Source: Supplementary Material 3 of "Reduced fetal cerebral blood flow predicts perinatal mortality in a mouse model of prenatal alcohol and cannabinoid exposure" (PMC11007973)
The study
The authors expose pregnant C57Bl/6J mice daily on gestational days 12-15 to ethanol vapour, the cannabinoid agonist CP-55,940, both, or neither. They image one fetus per dam by ultrasound on days 11, 13.5 and 16 to study blood flow in fetal cranial and umbilical arteries.

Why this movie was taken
It is an example from day 16, after the last exposure (label "G16 Light Blue", SAC Cohort 10). From file order it is probably the alcohol + cannabinoid fetus of a pair with an age-matched control; treatment and vessel are not printed, so this is unsure. The dam is under isoflurane. Single panel: greyscale is tissue echo; inside the yellow box colour shows Doppler flow, red-yellow for positive and blue-cyan for negative velocities along the beam (bar ±150.4 mm/s). Depth ruler at right, 1-10 mm; 32 MHz. The bottom bar counts 100 frames; real time is not given.

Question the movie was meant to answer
What do the presence, direction and pattern of blood flow look like in this fetus?

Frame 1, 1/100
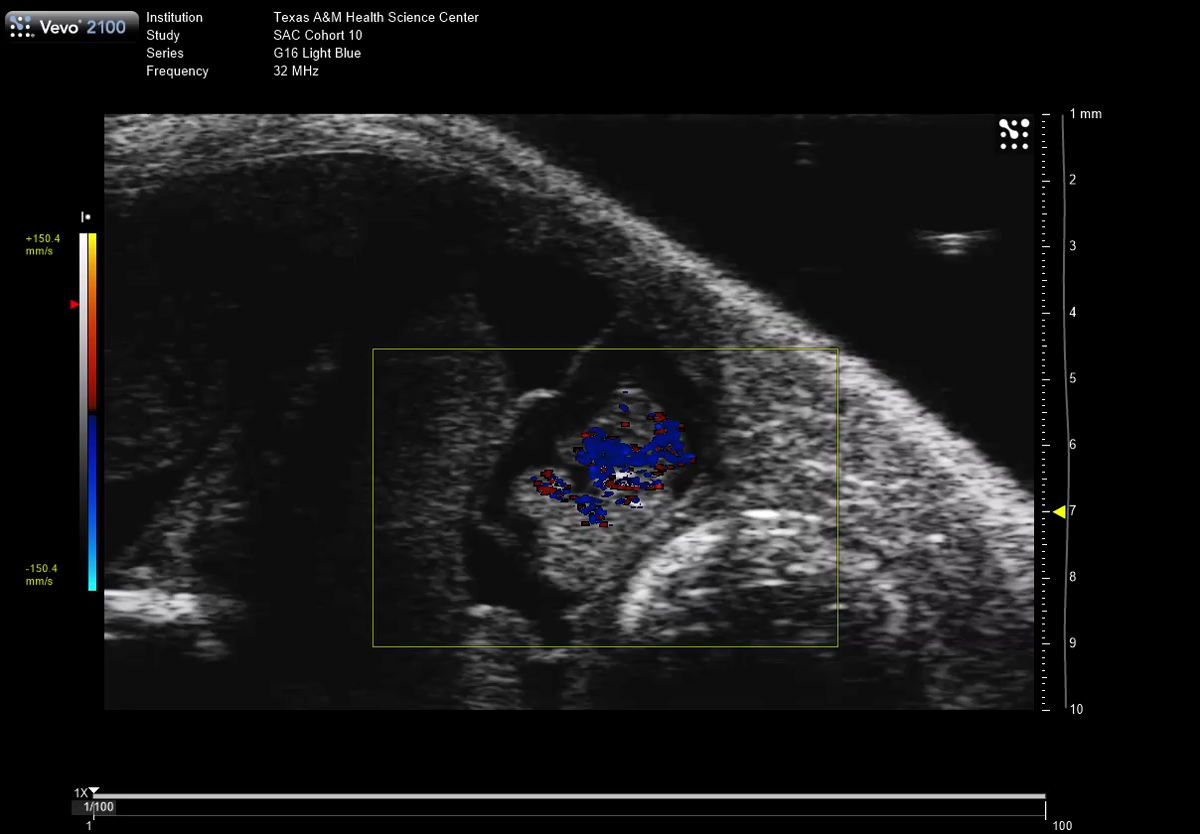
The system is a gestational day 16 mouse conceptus in the uterus, seen through the body wall of its anaesthetised dam. In a living fetus the heart drives blood to the head through the cranial arteries and out to the placenta through the umbilical arteries, where it exchanges gas and nutrients with maternal blood before the umbilical vein returns it. Each beat should therefore make arterial Doppler signal swell and fade along tube-like vessels. Ethanol crosses the placenta, and cannabinoid agonists can act on vascular and neural receptors, so combined exposure could alter or stop these flows, though one fetus cannot show a drug effect.

At this instant, a rounded, tissue-filled lobe about 2 mm across, partly bathed by echo-poor fluid, gives a ragged Doppler signal that does not trace a tube. Most of it is negative, conventionally away from the transducer, with very low velocities, mostly below about 10 mm/s along the beam. Small positive patches lie along its margins and below. Whether this is blood moving is doubtful: a pulsed-wave recording carrying the same fetus label, gated in the lower core of this lobe, shows no heartbeat waveform, only a band within about 10 mm/s of zero. Weak tissue motion or false signal beside a strong reflector could produce the colour, and very slow or oblique flow is not excluded. The lobe may be part of the fetus or placenta. The deeper, strongly reflecting arc may be bone, but its owner is unclear.

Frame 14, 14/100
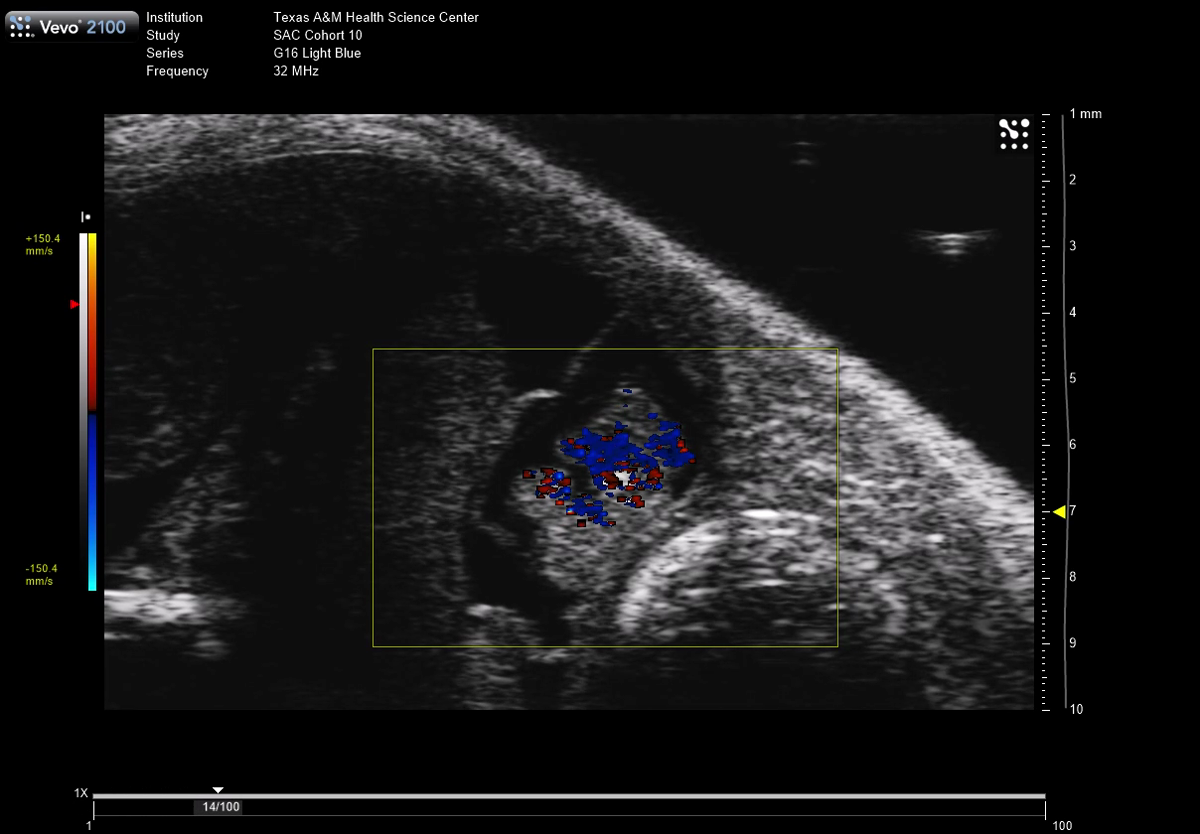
The lobe's Doppler signal persists without a heartbeat over this interval. The negative core stays in every frame, and its area wavers by only a few percent with no clear rhythm, as its outline breaks up and reconnects. In a comparison day 16 fetus recorded in the same way, the arterial signal swells and collapses about every eight frames, so colour averaging alone would not readily hide a strong arterial pulse. Steady venous seepage, slight tissue motion or false signal remain possible; normal arterial flow in this core is unlikely.

The smaller cluster at the structure's edge also stays in place while positive and negative patches swap within it. Its fixed position makes purely random noise less likely, but sign swapping without rhythm fits echoes that fluctuate near zero velocity, from weak tissue motion or from slow flow nearly perpendicular to the beam. The surrounding tissue and deeper arc barely shift, so maternal breathing is an unlikely source here.

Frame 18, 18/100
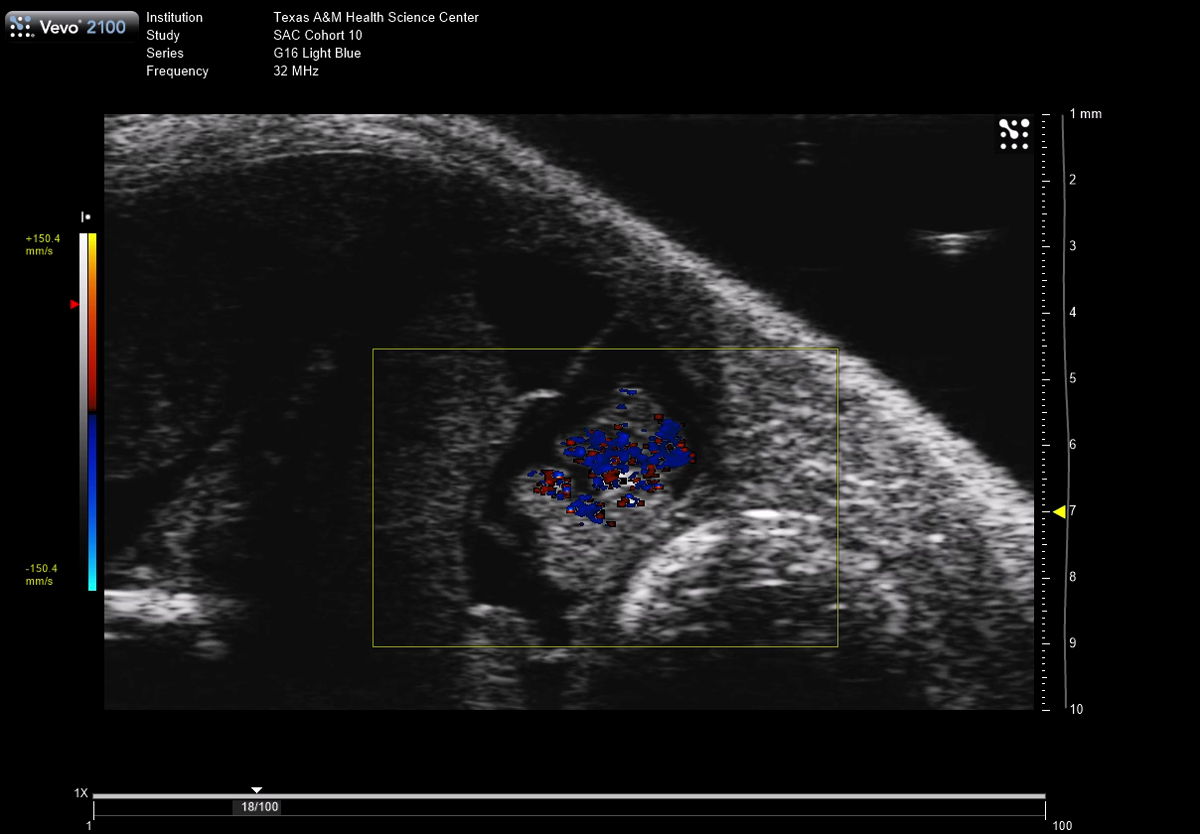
The lobe's Doppler signal did not visibly change phase over these frames. Its core keeps the same sign and the same low measured velocity, and its edges vary no more than they do between neighbouring frames. A small patch deeper in the structure also stays mostly negative. No surge or reversal stands out; these few frames are too short to cover a full beat, but they add nothing pulse-like to the steady signal already seen.

The mixed cluster at the edge contains a few higher negative velocities among its low ones. Isolated high values scattered among low ones of both signs could come from small vessels at different angles, but fluctuating echoes can produce them too. The mixed signs in the centre surround a strong tissue reflector, where slight wall or tissue vibration could add false flow. They are therefore weak evidence for a paired artery and vein.

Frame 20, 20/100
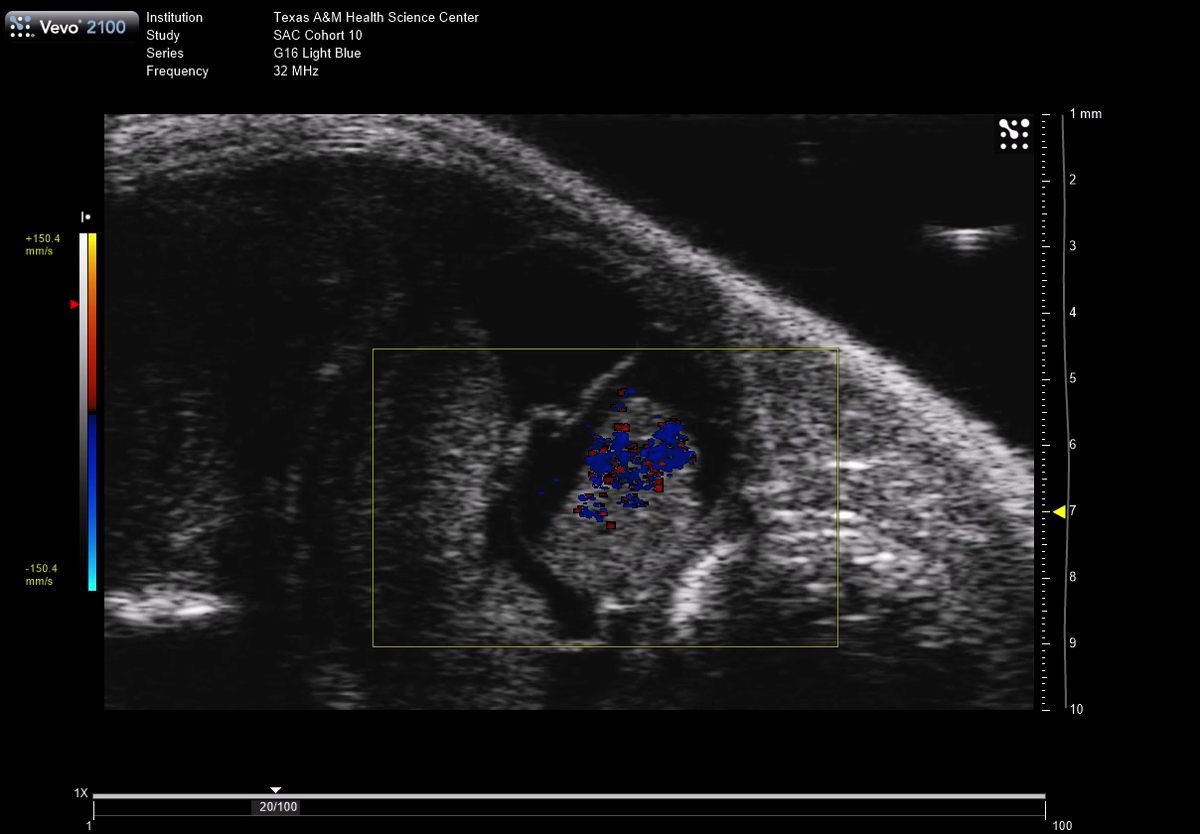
The dam's tissues and the lobe begin to shift together and then jump, most likely because a maternal breath carries the uterus through the imaging plane. Her flank bulges only about 0.05 mm in the first step and about 0.3 mm in the second, and the body wall, fluid space and deep arc all change with it, which fetal movement alone would not readily explain; a slip of the probe would look similar. The rounded structure is now cut at a different level, with a wider fluid gap beside it and only part of the arc in view.

The Doppler signal in its core survives the shift, still mostly negative and slow, and keeps nearly its old place while the tissue moves. A vessel should travel with its tissue, so carry-over by colour averaging or a source tied to the beam is at least as likely as flow. The mixed cluster at the edge is almost gone because fluid now occupies its site, so its loss probably reflects tissue leaving the plane, not a change in the tissue. Some mixed signs remain in the core although the strong reflector has gone, which weakens vibration there as their sole cause.

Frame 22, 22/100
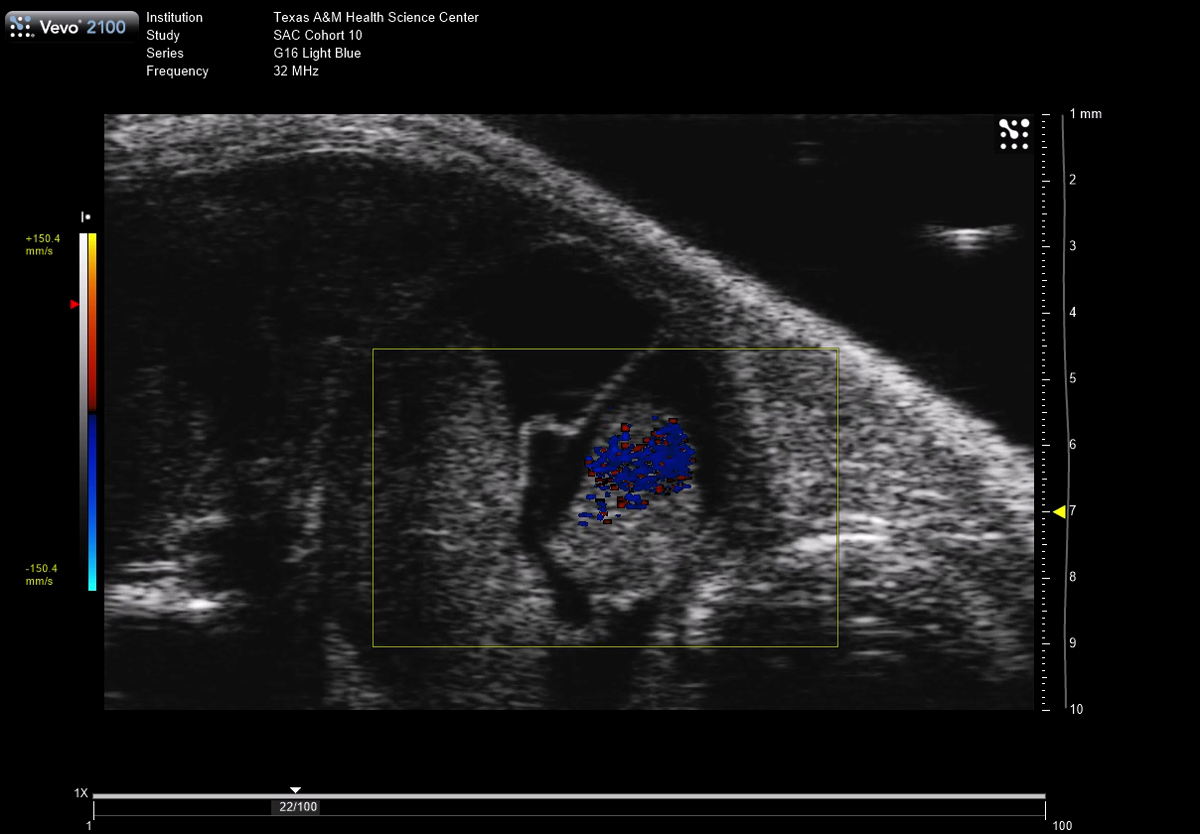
The dam's tissues swing further and then partly recover over these two steps, as expected if a maternal breath moves the uterus through the imaging plane. The deep arc almost disappears and then returns faintly, while a thin membrane beside the rounded structure dips and rises again. That partial return favours breathing over a simple probe slip, although a full cycle has not been shown. The membrane now stands out as a continuous sheet between two fluid spaces, so it is probably amnion or visceral yolk sac. The lobe is almost encircled by fluid here, and the arc's remnants lie across that gap, so the arc probably does not belong to the lobe itself.

The Doppler core is filled more evenly with slow negative signal, which spreads into the site of the vanished reflector. This follows the change of plane in two steps and needs no stronger heartbeat. Because the signal nearly stays put while the membrane moves, frame averaging may also be filling it in.

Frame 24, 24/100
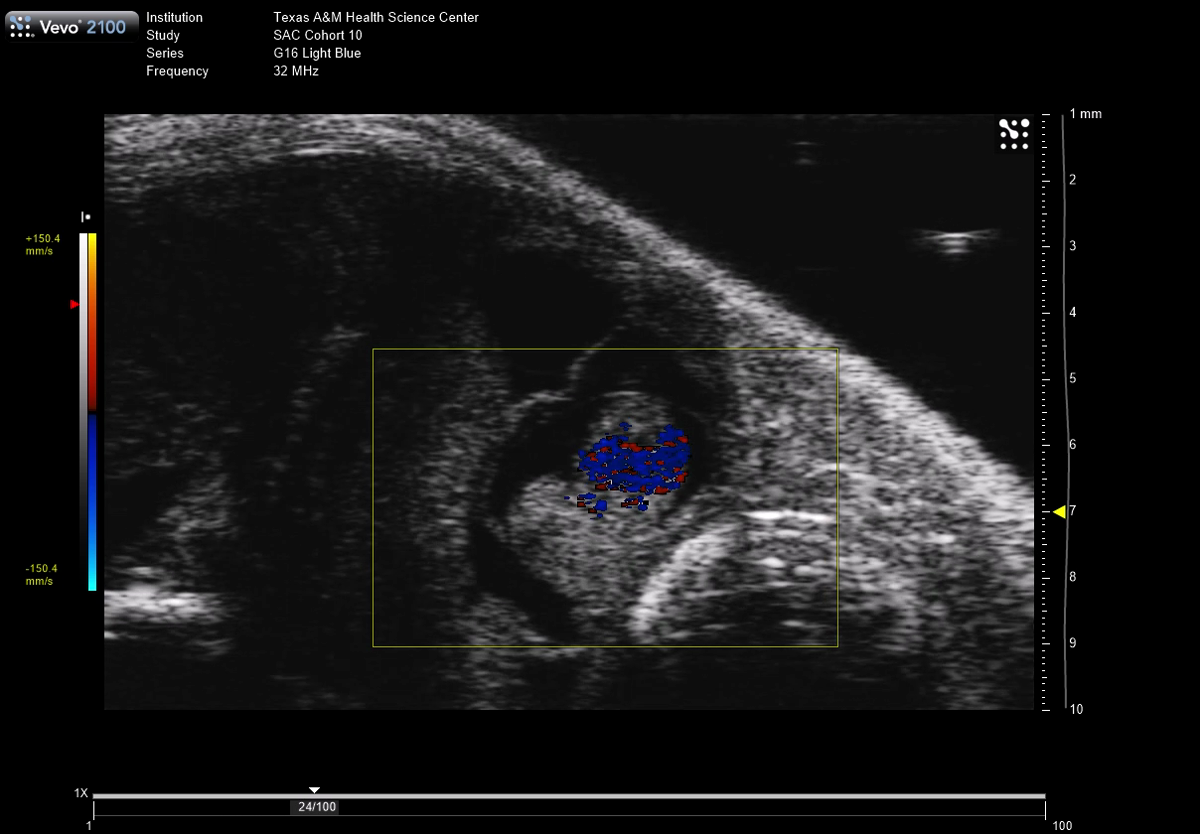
The dam's tissues are settling back after the displacement, which strengthens the case for a maternal breath over a probe slip. Most of the recovery comes in the first step: the deep arc regains its strong, curved outline, and the second step adds a smaller shift while the membrane partly fades from the plane. The arc's curve and the shadow-like dark zone beneath it fit bone, though the fluid seen between it and the lobe means it may belong to a neighbouring fetus or to the dam. The rounded structure now appears as a lobe joined by a narrower waist to broader tissue below, so it is probably a fetal part or placental tissue cut near its attachment.

The Doppler signal in the lobe stays mostly negative and slow, with more positive specks than before. It barely moves as the anatomy shifts, and it reaches the fluid-filled notch at the waist, so some is probably carried over by averaging. The fuller core fill noted earlier therefore need not mean flow, and nothing pulse-like appears during this motion.

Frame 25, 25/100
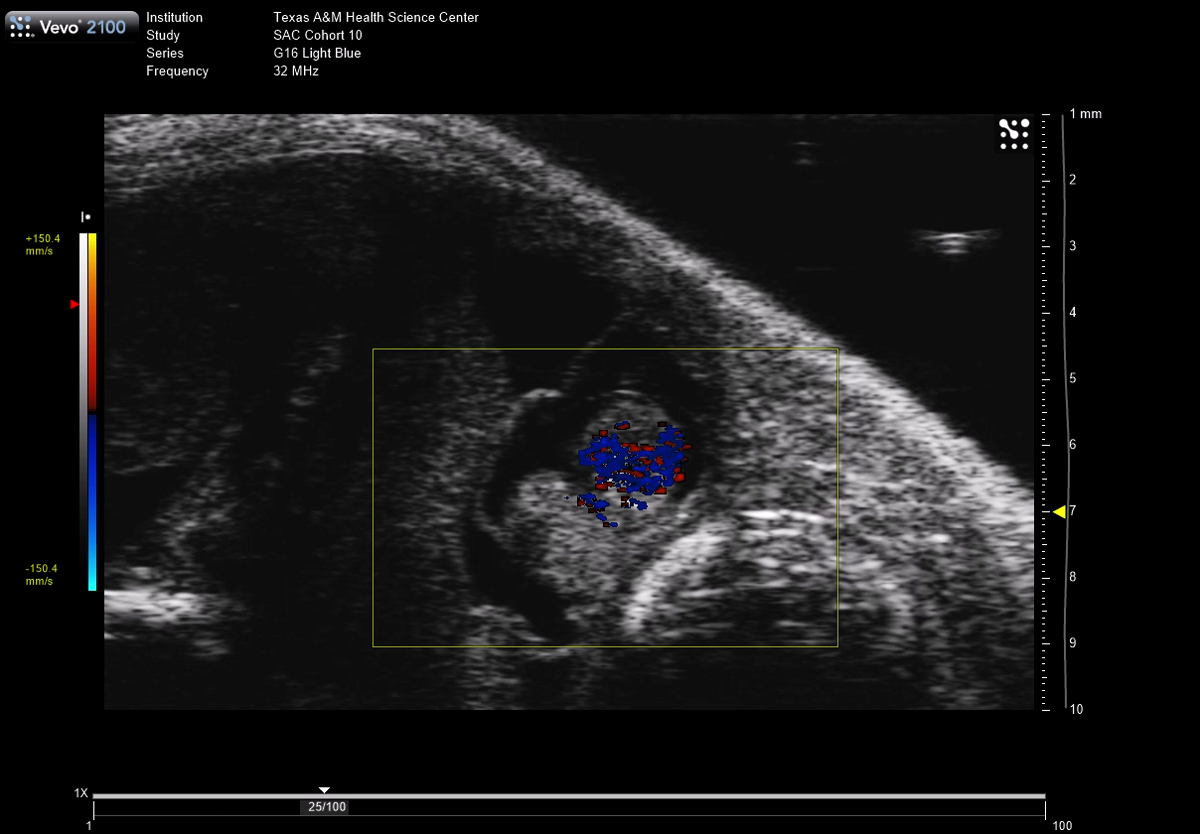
The dam's tissues keep settling, but more slowly: the deep arc and the tissue above it slide together by only about 0.1 mm, far less than in the earlier jumps. A fast displacement followed by a slowing return fits the relaxation after a maternal breath. The arc's far limb is now clearer, so it reads as a dome about 4 mm across with echoes inside, possibly skull or trunk of a fetus, although maternal bone or bowel is not excluded. The membrane's upper strand fades while its lower part stays sharp, as expected when a thin sheet tilts or leaves the plane.

The Doppler signal in the lobe remains slow and mostly negative. The core is slightly more broken, with more positive specks, but this is no larger than the earlier flicker. The signal again stays in place as the tissue slides, so carry-over remains possible, and nothing beats.

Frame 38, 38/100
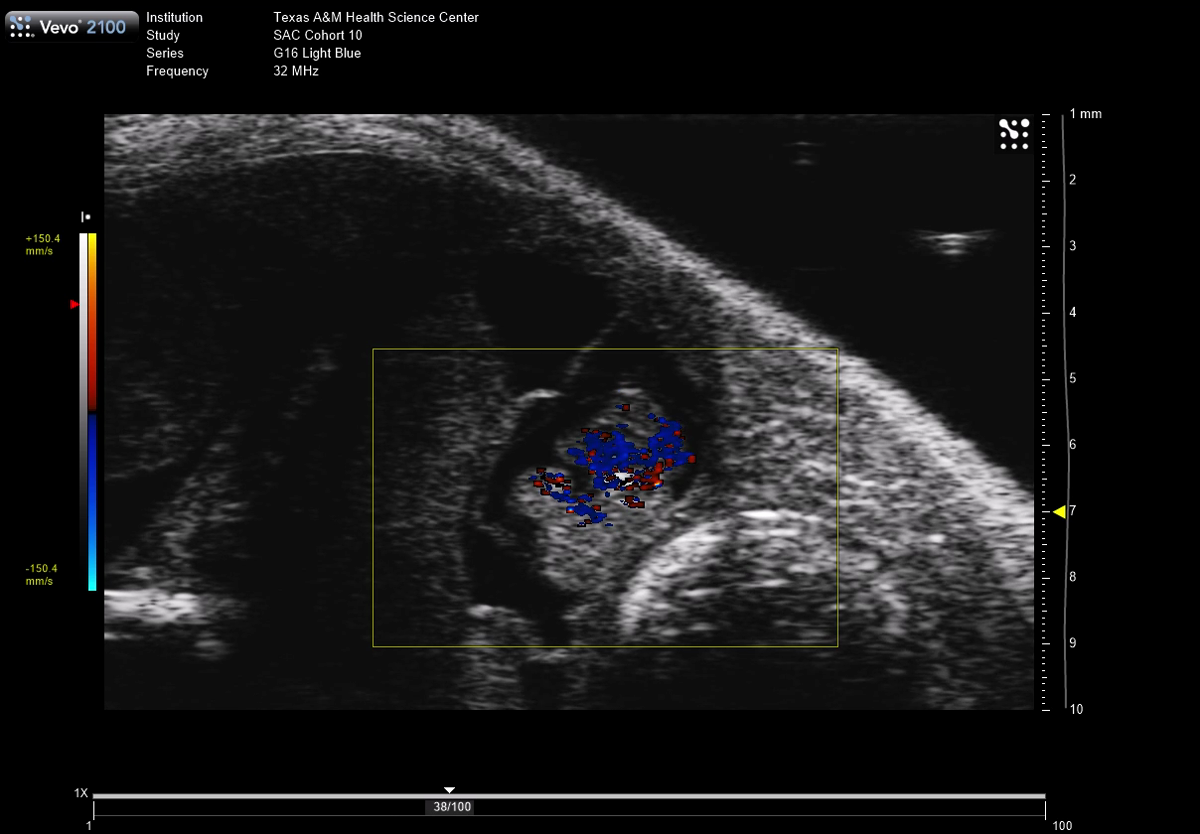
The dam's tissues come to rest in roughly their pre-displacement position, so this movie now shows one complete excursion and return, as expected from a single maternal breath; a second breath has not appeared. The dome barely moves after the first few frames, and the membrane's upper strand is back in plane.

As the tissue returns, the Doppler signal reappears in the cluster at the lobe's edge, first as a small patch and then as a fuller group of mixed signs. Carry-over cannot explain this, because the signal had been nearly absent there. Its source therefore sits in that tissue and had only left the plane, but a patch of unsteady mixed signs does not show that the source is a perfused vessel.

In the core, slow negative signal persists above the returning bright reflector, while positive patches gather beside and below it. The link with the reflector makes wall or tissue vibration, or false signal at a strong echo, at least as plausible as an opposing vessel. With the anatomy still for about a dozen frames, no rhythmic surge appears, which argues against a strong arterial pulse in this lobe.

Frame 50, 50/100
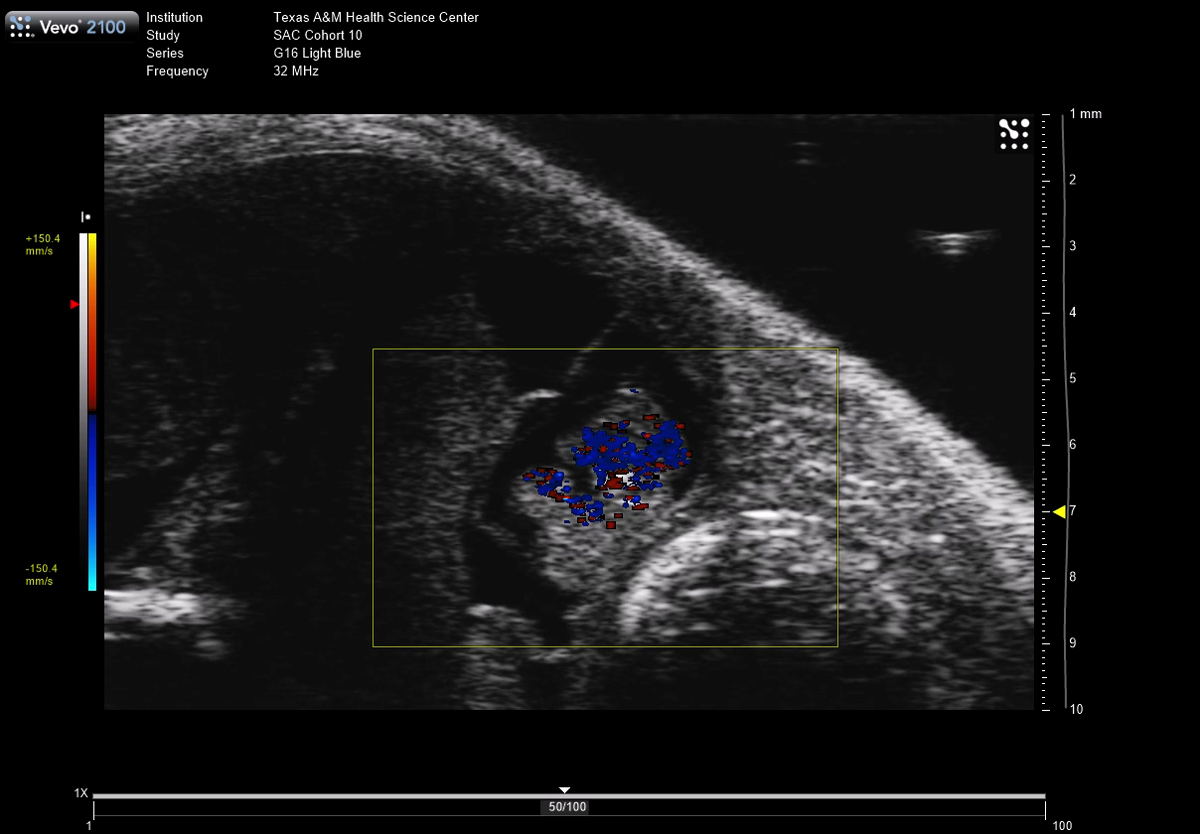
The conceptus and maternal tissues stay almost still over this interval, an apparent pause between breaths, so changes in the Doppler signal are now less likely to come from bulk motion. The lobe's core keeps its slow, mostly negative signal. Total negative area creeps up by about a quarter before slipping back slightly, without a surge, gap or reversal. A slow drift over ten frames does not resemble a heartbeat, so it more likely reflects a small change in plane or echo strength.

The positive patches beside and below the bright reflector shrink by roughly a third or more around the middle of the interval and recover only partly. A steady opposing vessel should have held its area in this fixed plane, so that explanation weakens, while intermittent vibration fits better; a single fading is not a rhythm.

The edge cluster persists and becomes clearly more negative than earlier. Absence of pulsation through this still period argues against arterial flow in the lobe and leaves slow venous flow or non-flow signal.

